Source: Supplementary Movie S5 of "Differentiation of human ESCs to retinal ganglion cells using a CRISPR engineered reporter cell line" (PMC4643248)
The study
The authors put a membrane-targeted mCherry reporter into the BRN3B (POU4F2) gene of H7 human embryonic stem cells (line A81-H7), so that cells expressing this retinal ganglion cell marker fluoresce. They differentiate the line in adherent culture, characterise the mCherry+ cells, and test artificial fibre scaffolds as a step towards an in vitro optic nerve model.

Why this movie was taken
It is part of the scaffold tests. Differentiated retinal cultures (not FACS-sorted) were dissociated into clusters and plated in Matrigel droplets on Matrigel-coated, aligned electrospun polycaprolactone nanofibers (mean diameter about 630 nm), then kept for 13 days before live imaging. Single panel, mCherry fluorescence only, with contrast inverted: dark means mCherry signal, grey means background. The nanofibers carry no label of their own. 20x objective, EVOS system, one image every 15 min for 24 h (96 frames). No scale bar or clock is printed.

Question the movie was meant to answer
How do mCherry-labelled neurites behave on an aligned nanofiber substrate over a day, in arrangement, position and length?

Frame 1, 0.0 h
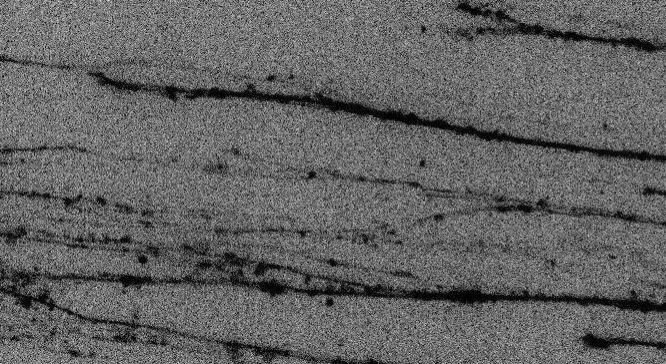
These are human stem cell-derived neurons that have switched on BRN3B, a transcription factor gene typical of retinal ganglion cells. The reporter coats their membranes with mCherry, so even thin neurites show, while the nanofibers and any BRN3B-negative cells in this unsorted culture stay invisible. In other work, a growth cone at each axon tip grips laminin, abundant in Matrigel, through integrins and pulls forward by actin-microtubule dynamics; fibers about as narrow as an axon restrict where it can adhere and steer it lengthwise. Axons also stick to each other through adhesion molecules such as L1 and NCAM, forming fascicles as in the optic nerve. The next day of imaging tests whether these neurites extend, retract, shift or merge.

After 13 days, the neurites are already long and nearly parallel, as expected if the hidden fibers guide them. Thick, continuous strands are probably fascicles of many axons; between them run faint, beaded processes, likely single neurites or small groups, some converging on shared tracts. One thick strand narrows abruptly into a thin process, as if a few axons run ahead of the bundle. Another ends in a swelling that could be a growth cone, a retraction bulb or a small cell body. The scattered dots may be varicosities or membrane fragments; one frame cannot show direction or health.

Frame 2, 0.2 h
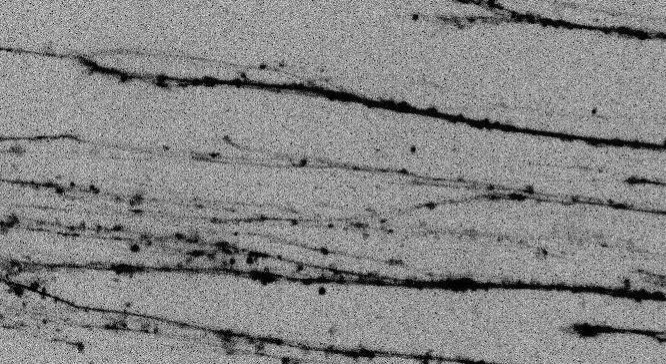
The neurite network holds its arrangement over these 15 minutes: the strands keep their order, spacing and branch points, and no neurite clearly grows, retracts or joins another. Bundles, swellings and isolated dots all shift together by nearly the same amount, so this is stage or scaffold drift rather than axons moving along the fibers. Such stability fits mature fascicles, in which adhesion to the matrix and between axons, plus microtubule-rich shafts, would resist rapid rearrangement.

The faint beaded processes between the bundles now stand out better, including a thin one running beside the uppermost long bundle; sharper focus and lower noise explain this better than new outgrowth or rising BRN3B reporter expression. A short process at the edge reaches slightly farther than drift predicts, perhaps by tip advance, but the focus change makes that uncertain. The swollen end below it only drifts, so its identity as growth cone or retraction bulb remains open.

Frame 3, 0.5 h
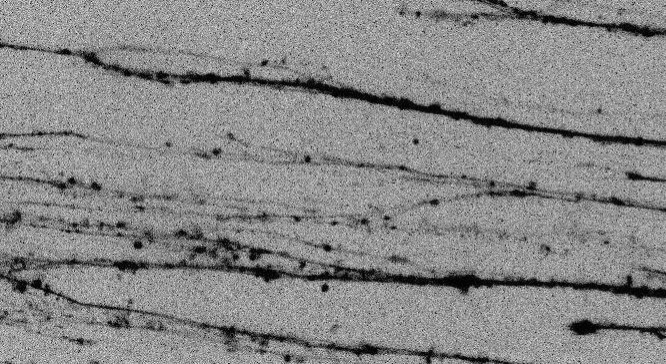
The bundled neurites hold their paths and branch points, while small swellings and an end change shape, so what activity there is seems local. Most of the displacement is again shared drift. The swollen ending at the tip of the lower isolated strand breaks that pattern: it has become rounder and more compact, with a thinner-looking shaft behind it, and it reaches slightly ahead of where drift would carry it. This modestly weakens my earlier reading that it only drifts. The ending could be a growth cone pushing forward, or membrane collecting in a stalled bulb; two frames cannot decide.

Several bumps along the uppermost thick bundle also change outline. These could be varicosities shifting as cargo moves within axons, or small processes and cells on the bundle's surface, although focus may contribute. The two converging neurites in the middle stay separate up to their shared tract, with no visible zippering so far.

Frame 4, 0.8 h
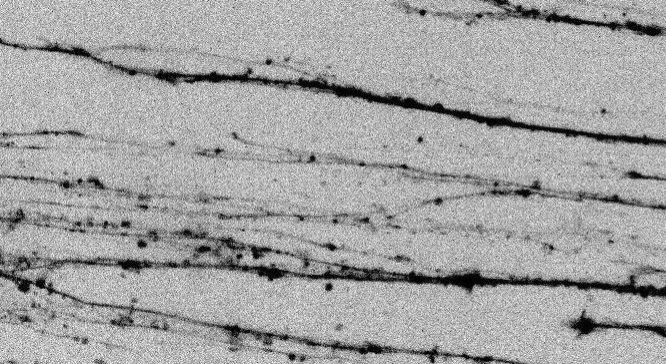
The isolated strand's swollen ending now behaves more like a growth cone: it has changed from a compact ball into a star-shaped tip with short spikes pointing forward and sideways. It has kept its place while its neighbours drifted back along the strand, so it probably advanced slightly. The spikes could be filopodia, actin-filled probes that test the matrix for adhesion. This weakens the stalled-bulb reading, although a small cell body putting out processes remains possible.

On the uppermost bundle, the swelling at the bend has moved along the strand toward its thin end, against the shared drift, and the stretch it left is thinner. A smaller swelling ahead of it appears to move the same way. Directed movement of this kind fits growth cones using older axons as a track, but moving varicosities or a migrating labelled cell could look similar.

The fascicles keep their overall paths, so the fixed layout carries active traffic.

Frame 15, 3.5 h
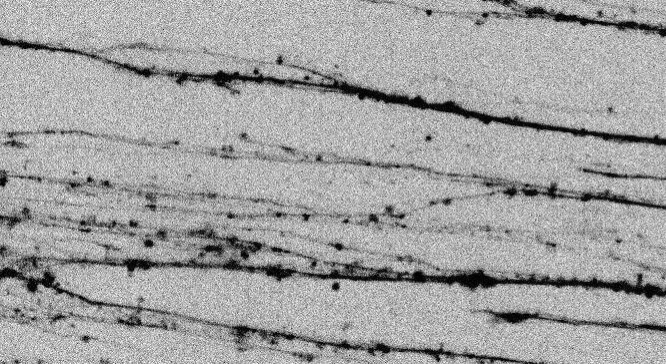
The isolated neurite is now clearly growing: its ending has moved well ahead of its former position, against the small shared drift, and a continuous shaft fills the path behind. This all but excludes a retraction bulb, though a labelled cell migrating with a trailing process is not fully ruled out. Growth comes in bursts. The tip surges until about 1.7 h, nearly stalls until 3 h while it turns blunt and splays, then lunges forward as a streamlined cone with a thin leading process. In cultured Aplysia neurons, large spread growth cones likewise pause and smaller ones grow faster [PMC4870373]; a similar switch probably applies here.

A shorter neurite near the converging pair follows a similar pattern: it barely moves until 2.5 h, then its thick tip thins and extends in the same direction. Between the two, a faint process reaches forward by 3 h but is much less distinct at 3.5 h, perhaps partly withdrawn.

Older tracks carry traffic too. The thin extension of the uppermost bundle fills out by about 1.2 h as a swelling, perhaps a growth cone, runs along it and out of view. On the thick lower bundle a faint swelling travels steadily the opposite way from about 1 h, so movement is already bidirectional. The bundles keep their layout.

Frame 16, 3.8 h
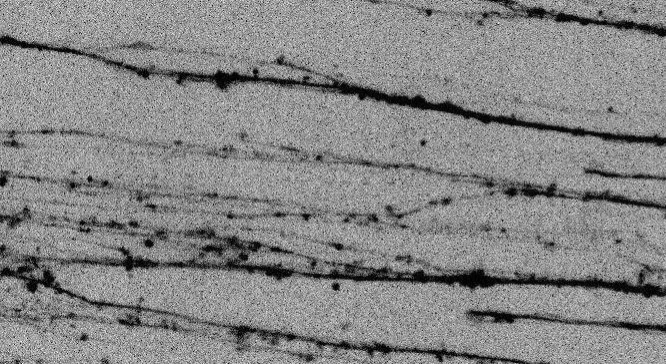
The isolated neurite appears to be turning its latest lunge into lasting axon. The thin leading process at its tip has thickened into a sturdy extension, while the swelling behind it has shrunk and slid a little forward and the shaft behind looks fuller. The tip itself gained only a short distance, with almost no shared drift now. In other neurons, microtubules and organelles fill a new protrusion (engorgement) and the growth cone's neck then narrows into shaft (consolidation); that probably explains this slower phase. The shorter neurite's tip has stalled again, so the two are not in step.

A faint dark tip, probably a growth cone of a third axon, now lies just above a short side spike on the thick lower bundle. The spike itself was present from early on, so it seems longer mainly because the two overlap; contact between them is unproven in a flat image. On the uppermost bundle, the large swelling has pulled in its splayed side process and become compact, whereas a swelling on the lower bundle has put out a short process. Both fit growth cones or small cells exploring existing axons.

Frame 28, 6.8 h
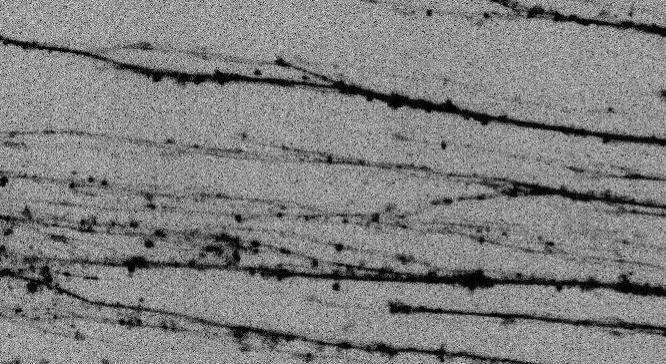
New growth cones enter and meet older axons in two ways. One appears beside the middle fascicle at 4.0 h, bridges to it by 4.5 h and has merged with it by about 5.5 h, leaving its shaft as a side branch. Dark material then moves on along the fascicle, so that its two strands, still distinct at 6.2 h, look merged at 6.8 h. A growth cone switching from open substrate onto older axons, probably through axon-axon adhesion, explains this better than zippering of the strands.

A third axon enters the gap above the thick lower bundle, trailing a thin shaft, and slows after 5.8 h. A smaller dark spot approaches it from the opposite side along the same track; by about 6.5 to 6.8 h they meet, leaving one continuous line. Contact between oncoming tips could explain the stop, although they may only overlap.

The isolated axon gained length quickest before 4.2 h, then more gradually behind a broadened tip, with a much fainter process ahead of it. The shorter neurite's thick end has barely moved, while a fine process from it covered over twice the isolated tip's distance, passing an isolated dot by 6.2 h. The dot shifted backward against this advance; rearward actin flow or tension could drag attached material this way.

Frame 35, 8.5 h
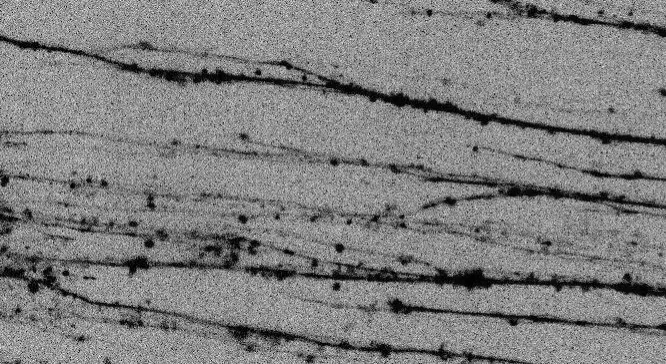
Growth is fastest in the middle fascicle, where the dark material that joined it now emerges as a new process, surging ahead after about 7.2 h alongside a faint older neurite. It leaves a sturdy shaft behind, as expected if its growth cone uses an existing axon, a hidden fiber or both as a track. Two lines now run beyond the junction, so the strands had overlapped with this cone rather than zippered.

Other tips reverse. The isolated axon sends a slim lunge forward until about 7.5 h, then loses it by 7.8 h and rounds into a compact bulb, with almost no net gain; the fine process ahead of it persists. Perhaps its adhesions failed before microtubules could stabilise the lunge. The shorter neurite's fine process runs on to its farthest point at about 7.2 h, then vanishes by 7.5 h, and the dot on its path jumps backward and then holds. The straighter line behind the dot suggests retraction under tension, a better explanation for this jump than rearward actin flow alone. The third axon stays stalled where it met the oncoming spot.

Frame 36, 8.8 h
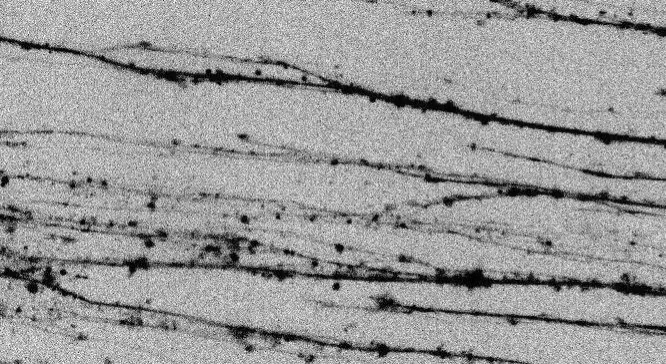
The isolated axon recovers from its retraction: its compact bulb, which had persisted for about 45 minutes, has reopened within one 15-minute step into a spiky, splayed growth cone and moved forward, with almost no shared drift to explain the shift. The bulb was therefore a reversible collapse rather than a failed axon. Renewed actin protrusion and adhesion probably restored it, since its shaft stayed intact.

The middle fascicle's upper process now pauses. The dark mass near its front has largely dispersed, leaving a thin thread, while the end of its sturdy shaft has rounded into a blunt swelling without advancing. Membrane may have flowed back after a partial withdrawal, though a focus change could dim the fine front. The fascicle's lower branch does the reverse: its swelling barely moves, but the stout process ahead of it has become thinner and reaches farther, a likely exploratory extension.

The third axon stays stalled, its tip more compact. Neighbouring axons on the same aligned substrate thus switch independently between advance and pause.

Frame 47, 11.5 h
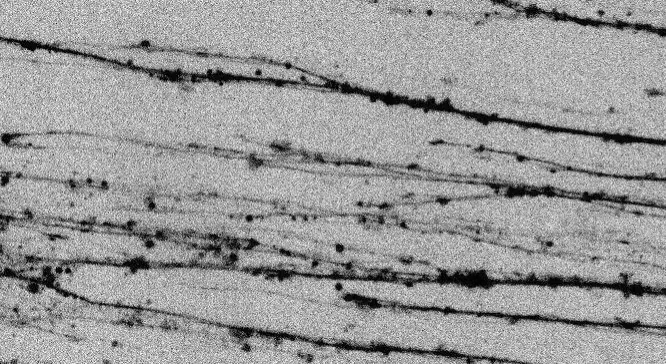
Older neurites are now guiding growth cones one after another. On the middle fascicle, a cone that sat just beyond the junction advances about five times as far as the isolated axon's tip, drawing out a thin new shaft. It surges until 9.8 h, nearly pauses, probes sideways around 10.5 h, then runs forward again. Dark swellings also move ahead along the neighbouring upper strand after 9.8 h, probably growth cones using it as a track. Beside the uppermost bundle, another front leaves a kink in a side strand at about 8.8 h and runs along a faint older process until about 10 h, leaving a darker shaft.

The isolated axon lunges by 9.2 h, leaving a thinned neck that refills by 10.0 h, consistent with consolidation. It then stalls beside a stationary dot; contact might hold it there, but these pauses also occur without obstacles. The shorter neurite's fine front passes its own dot by 9.2 h, withdraws by 10.8 h and advances again by 11 h. The lower branch's front thins while its swelling stays put, and the third axon remains stalled. On the thick lower bundle a swelling again travels opposite to these cones, so fast traffic runs both ways where the main bundles barely move.

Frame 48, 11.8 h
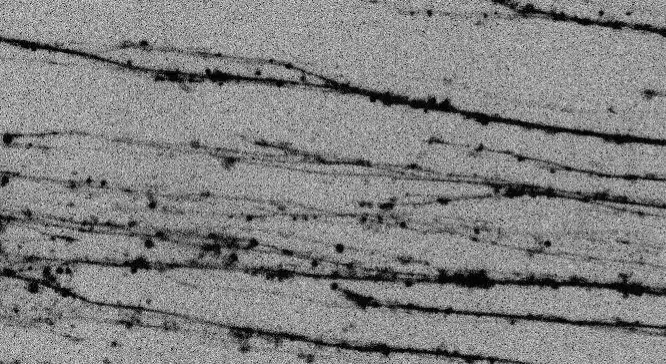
Two neighbouring growth cones on the middle fascicle advance together, in the same direction and with almost no shared drift. The lower cone covers the greater distance, leaving a thin shaft where its swelling sat and keeping a fan-shaped flank off the track. The upper one changes from a compact mass into a streamlined cone, its front moving forward as a full shaft forms behind. Microtubules entering the cone and actin narrowing could explain that change. A swelling farther ahead only rounds up in place, so the fascicle does not move as a unit.

The isolated axon gains little, but its tip remodels: the thick part has gathered farther back, while a tapered process points at the dot ahead. That dot has shifted slightly forward, so it is no longer the fixed obstacle I described at 11.5 h; contact or pushing is possible but unproven. The third axon remains stalled, and the main bundles hold their paths.

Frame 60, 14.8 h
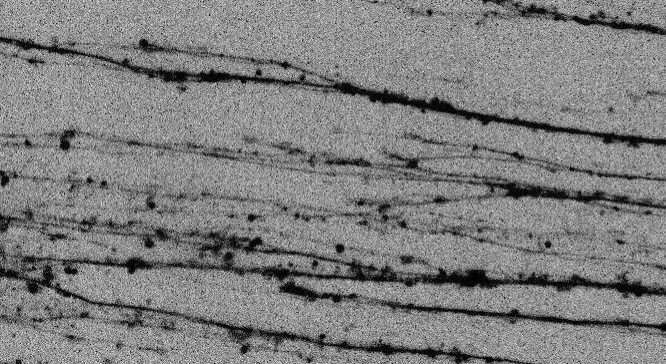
Growth cones stay active, and traffic continues both ways. The isolated axon barely gains length until 13.2 h, staying broad and ending as a blunt, splayed mass; it then surges until about 14.2 h as a tapered cone trailing new shaft, and slows beside the thick lower bundle, which it may have touched. The dot ahead is no longer distinct from 12.0 h, so it was not a lasting barrier; it may have been engulfed, or been part of the tip.

The shorter neurite also extends, and after about 13 h a second process diverges from its track and reaches the middle fascicle's upper strand, where a swelling has darkened. This looks like a growth cone switching tracks, perhaps through axon adhesion, though overlap is possible.

Two structures travel opposite to these cones. On the lowest bundle, a dark spindle moves steadily along the strand from about 11.8 h and covers roughly a quarter of the field by 14.8 h; a growth cone following older axons or a moving swelling inside one could look like this. Farther along the middle fascicle's upper strand, a round body drifts the same way, mostly after 12.8 h, and becomes two-lobed. It could be a retraction bulb or a migrating labelled cell. The main bundles hold their paths.

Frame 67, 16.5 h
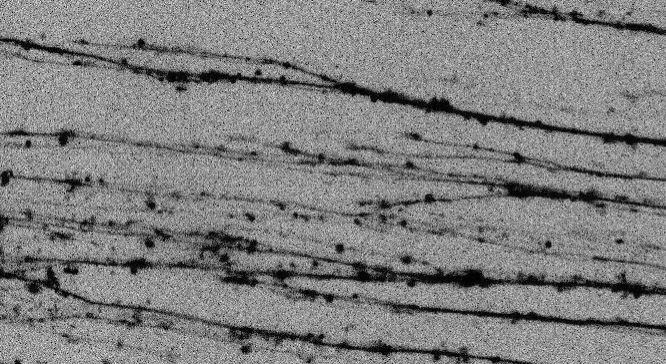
The isolated axon's growth cone meets the thick lower bundle and then travels alongside it, strengthening the possible contact noted at 14.8 h. The cone broadens and bends toward the bundle by 15.2 h, and their signals merge by 15.5 h. By 16.0 h the cone has moved on beside the bundle; at 16.5 h it is a flattened mass farther ahead, leaving a thin, forked shaft and a dark node at the meeting place. It does not simply cross over, so adhesion to the bundle's axons, perhaps through L1 or NCAM, probably guides it, though a hidden fiber beside the bundle could do the same. After the cone that joined the middle fascicle around 5 h, this is the second clear candidate for an axon joining a fascicle.

Another growth cone comes from the opposite side. It emerges at the field's edge at about 15.8 h and runs along a faint old strand between the middle fascicle and the thick lower bundle, darkening the path behind it. A lengthening shaft fits an axon growing the other way better than a retraction bulb. Elsewhere, an oblique side process on the middle fascicle thickens while its end swelling hardly advances, perhaps consolidation, and the third axon stays stalled.

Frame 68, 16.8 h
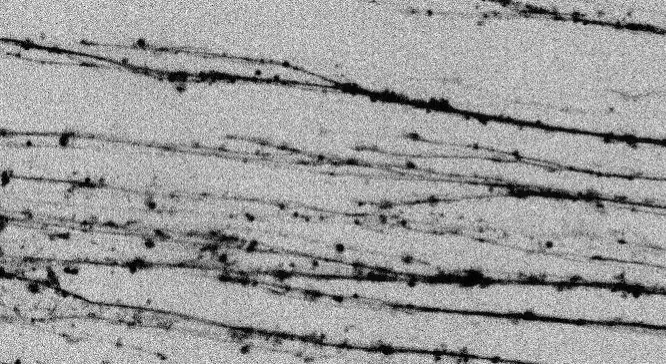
On the middle fascicle's upper strand, one growth cone stretches out. The compact swelling there at 16.5 h has become a slender process reaching well ahead, probably as its growth cone thins and runs along the strand. A faint line already lay on this path, so the cone may be following an older neurite rather than open substrate, and the lower image noise may exaggerate the gain.

Nearer the junction, the swelling at a fork between two strands has shrunk, and a dark segment now lies ahead of it on the lower strand. This fits a growth cone leaving the branch point along one of two available tracks, although moving membrane cargo could look similar.

The cone growing from the opposite side also moves on along its old strand, still dark and elongated, with its shaft intact behind it. The isolated axon's flattened tip moves forward only slightly beside the thick bundle and becomes slimmer, still consistent with guidance by the bundle. The main bundles hold their paths with almost no shared drift.

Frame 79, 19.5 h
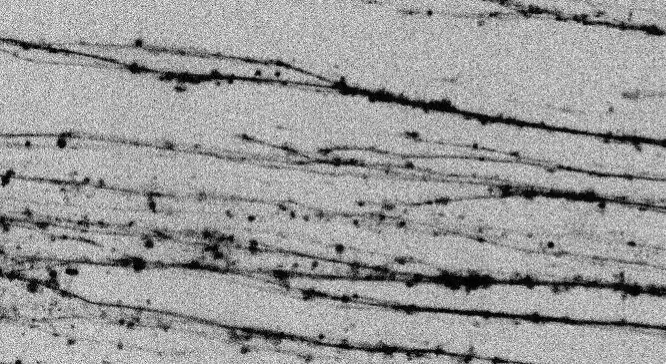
The isolated axon seems to complete its entry into a shared track. By 17.2 h its flattened cone has stretched forward into a slim, dark streak that meets the thinner strand ahead of the thick bundle. From about 18 h it can be followed only as a swelling within that strand, reaching a larger, older swelling by about 19 h, while a thin shaft and persistent node mark the route behind. This fits fasciculation, probably through axon-axon adhesion, although a flat image cannot exclude close parallel growth.

On the middle fascicle, the slender process that ran forward at 16.8 h has slightly shortened and ends in a small knob, so that extension was partly exploratory. Beside it, another cone first compacts, then surges mainly from 17.2 to 18.0 h. It touches or overlaps a swelling on the adjacent strand, then creeps onward as a separate line with a sturdier shaft.

The cone from the opposite side advances in steps too, stalling near 17.2 h and again from 18.2 to 19.2 h before moving on, and its strand stays darker behind it. Pause and surge therefore occur in both growth directions. The main bundles still hold their layout.

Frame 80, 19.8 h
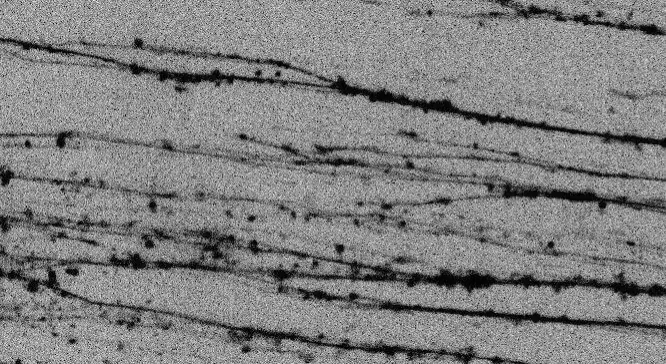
Several growth cones edge forward on their own while the bundles stay put; with almost no shared drift, these small gains probably reflect real tip movement. On the middle fascicle, one blunt tip has opened into a splayed wedge and reached slightly ahead. A fainter growth cone above it has flattened and stretched the same way. Both fit actin-driven probing before longer advance, but one interval cannot show whether the extensions will last.

The lowest thick strand in this group extends more clearly: the swelling near its end is less compact, and a thin process now reaches ahead beyond its former front. At the edge, just below the uppermost bundle, a faint process has also lengthened, although it lies near the detection limit.

By contrast, the swellings on the oblique process have hardly moved, only becoming more compact. Even late in the day, neighbouring axons still switch between growth and pause independently, while the mature shafts provide a stable framework.

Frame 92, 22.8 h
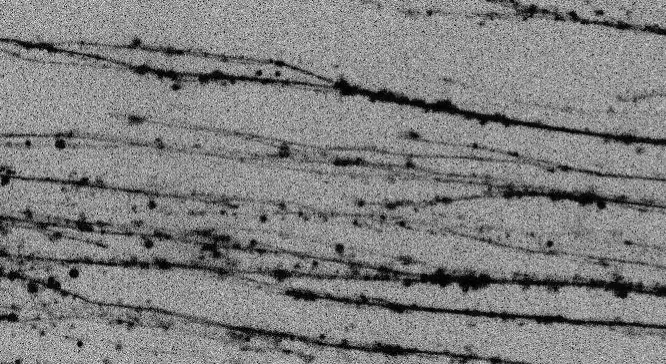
On the middle fascicle, one axon makes a long, steady run, probably using a neighbour as a guide. The splayed wedge of 19.8 h was the start of lasting growth: from about 20.2 h its growth cone advances by similar steps every half hour, without the long stalls seen elsewhere, and leaves a thin, continuous shaft. The slender process ahead of it thins and throws out a finer front at about 20.5 h; the advancing cone reaches its line around 20.8 h and follows it. The slender shaft stays visible as a branch meeting the new axon, so it did not simply withdraw, although which tip leads after 21.2 h is uncertain. The cone narrows to a streak around 21.8 h, then ends in a compact, frayed tip, perhaps as actin-driven probing and microtubule entry alternate.

The isolated axon's probable cone, now part of the strand ahead of the thick lower bundle, emerges beyond the large swelling there and moves well ahead by about 22 h. That swelling itself shifts slightly the opposite way, possibly a retraction bulb, returning membrane or a migrating cell. The cone growing from the opposite side slows after about 20.5 h. The main bundles hold their paths.

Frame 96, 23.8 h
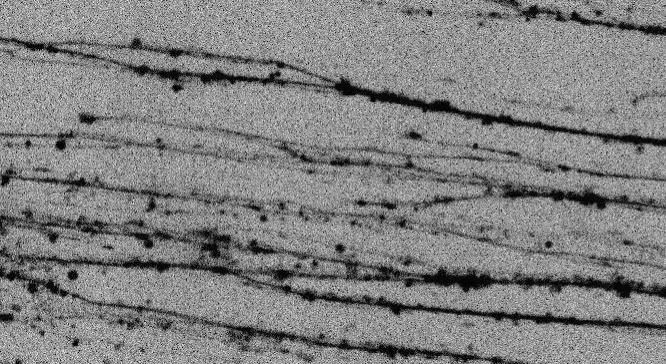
The strand first followed as the isolated axon sends a second wave of growth into the thick lower bundle, probably using its earlier axon as a track. Its thick end had stayed behind that axon's thin, forked shaft. At 23.0 h the end bends up to the persistent node, then dark material advances along the shaft until, by 23.8 h, it blends with the bundle in a continuous, sturdier link. A follower growth cone fits best, with axon-axon adhesion probably holding it to the older axon; membrane flowing into the shaft could look similar.

The middle fascicle's growth cone continues its long run, in gradually smaller steps, and stays compact while drawing out a thin shaft. Beside it, a knot at the base of the older slender process, briefly compact at 22.8 to 23.0 h, stretches back into the oblique link it formed before, so this is remodelling of an existing connection. The main bundles hold, so the day ends with active tips still lengthening and joining a stable, aligned framework.

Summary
Human stem cell-derived neurons with BRN3B switched on extended and rearranged axons within a stable framework of near-parallel bundles. Other work suggests growth cones pull on laminin-bound adhesions, microtubules consolidate the new shaft, and fibers or older axons steer it; none of these molecules is visible here.

The isolated axon began as a swollen ending, opened into a spiky cone by 0.8 h and grew in bursts. It collapsed by 7.8 h, recovered by 8.8 h, met the thick lower bundle at about 15.5 h and merged with a strand ahead by about 18 h. Material behind it then filled its thin shaft, giving a sturdier link by 23.8 h. Another cone joined the middle fascicle between 4.5 and 5.5 h and probably emerged from it after 7.2 h; later cones used the same routes, and one ran steadily from 20.2 h along a slender neighbour. A third axon stopped where it met an oncoming spot at about 6.8 h. Other features moved the opposite way from about 1 h, and one growth cone clearly grew that way from 15.8 h. Apart from early shared drift, the main bundles kept their paths, so most change occurred at tips, swellings and fine processes.

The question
The movie answers it partly. Arrangement is clear: neurites stay mostly parallel from 0.0 to 23.8 h, and new growth follows the same axis, in both directions along it. Position is also clear: main bundles hold their paths, while thin axons diverge, meet strands and probably join them (4.5 to 5.5 h; 15.2 to 18 h; 23.0 to 23.8 h). Length is dynamic: the isolated axon crosses over half the field between 0.0 and 16.8 h, while its lunge and the shorter neurite's fine front are lost at about 7.5 h.

Guidance by nanofibers remains inferred, because the fibers are unlabelled and there is no matched non-aligned control. In Movie S3 of this study, sorted neurons at low density send neurites in many directions, which is consistent with guidance here, but those cultures differ in age, density and sorting. Without a scale bar, I give no absolute growth rates.

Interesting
First, a second wave of material follows the isolated axon's shaft into the bundle (23.0 to 23.8 h). It could be a follower axon using a pioneer, or membrane flowing into one shaft. I am moderately sure something travels, less sure what. Sparse two-color labelling would separate axons; blocking L1 or NCAM would test adhesion.

Second, neighbouring growth cones surge, pause and collapse out of step, which I am confident about. Local adhesion or each axon's internal state may set the timing. Imaging actin, microtubules and fibers together, at shorter intervals, could distinguish these.

Third, traffic runs both ways. Most prominent tips advance in one direction, but fainter features cross the field the other way on the thick lower and lowest bundles, and one cone advances that way over about a quarter of the field (15.8 to 20.2 h), darkening its strand. Axons arriving from cell clusters on both sides would explain this; some reverse movers could instead be retraction bulbs, migrating cells or growth cone-like actin waves, which travel along neurite shafts in young hippocampal neurons [PMC5741660]. Wider fields, nuclear labels and actin markers would help.

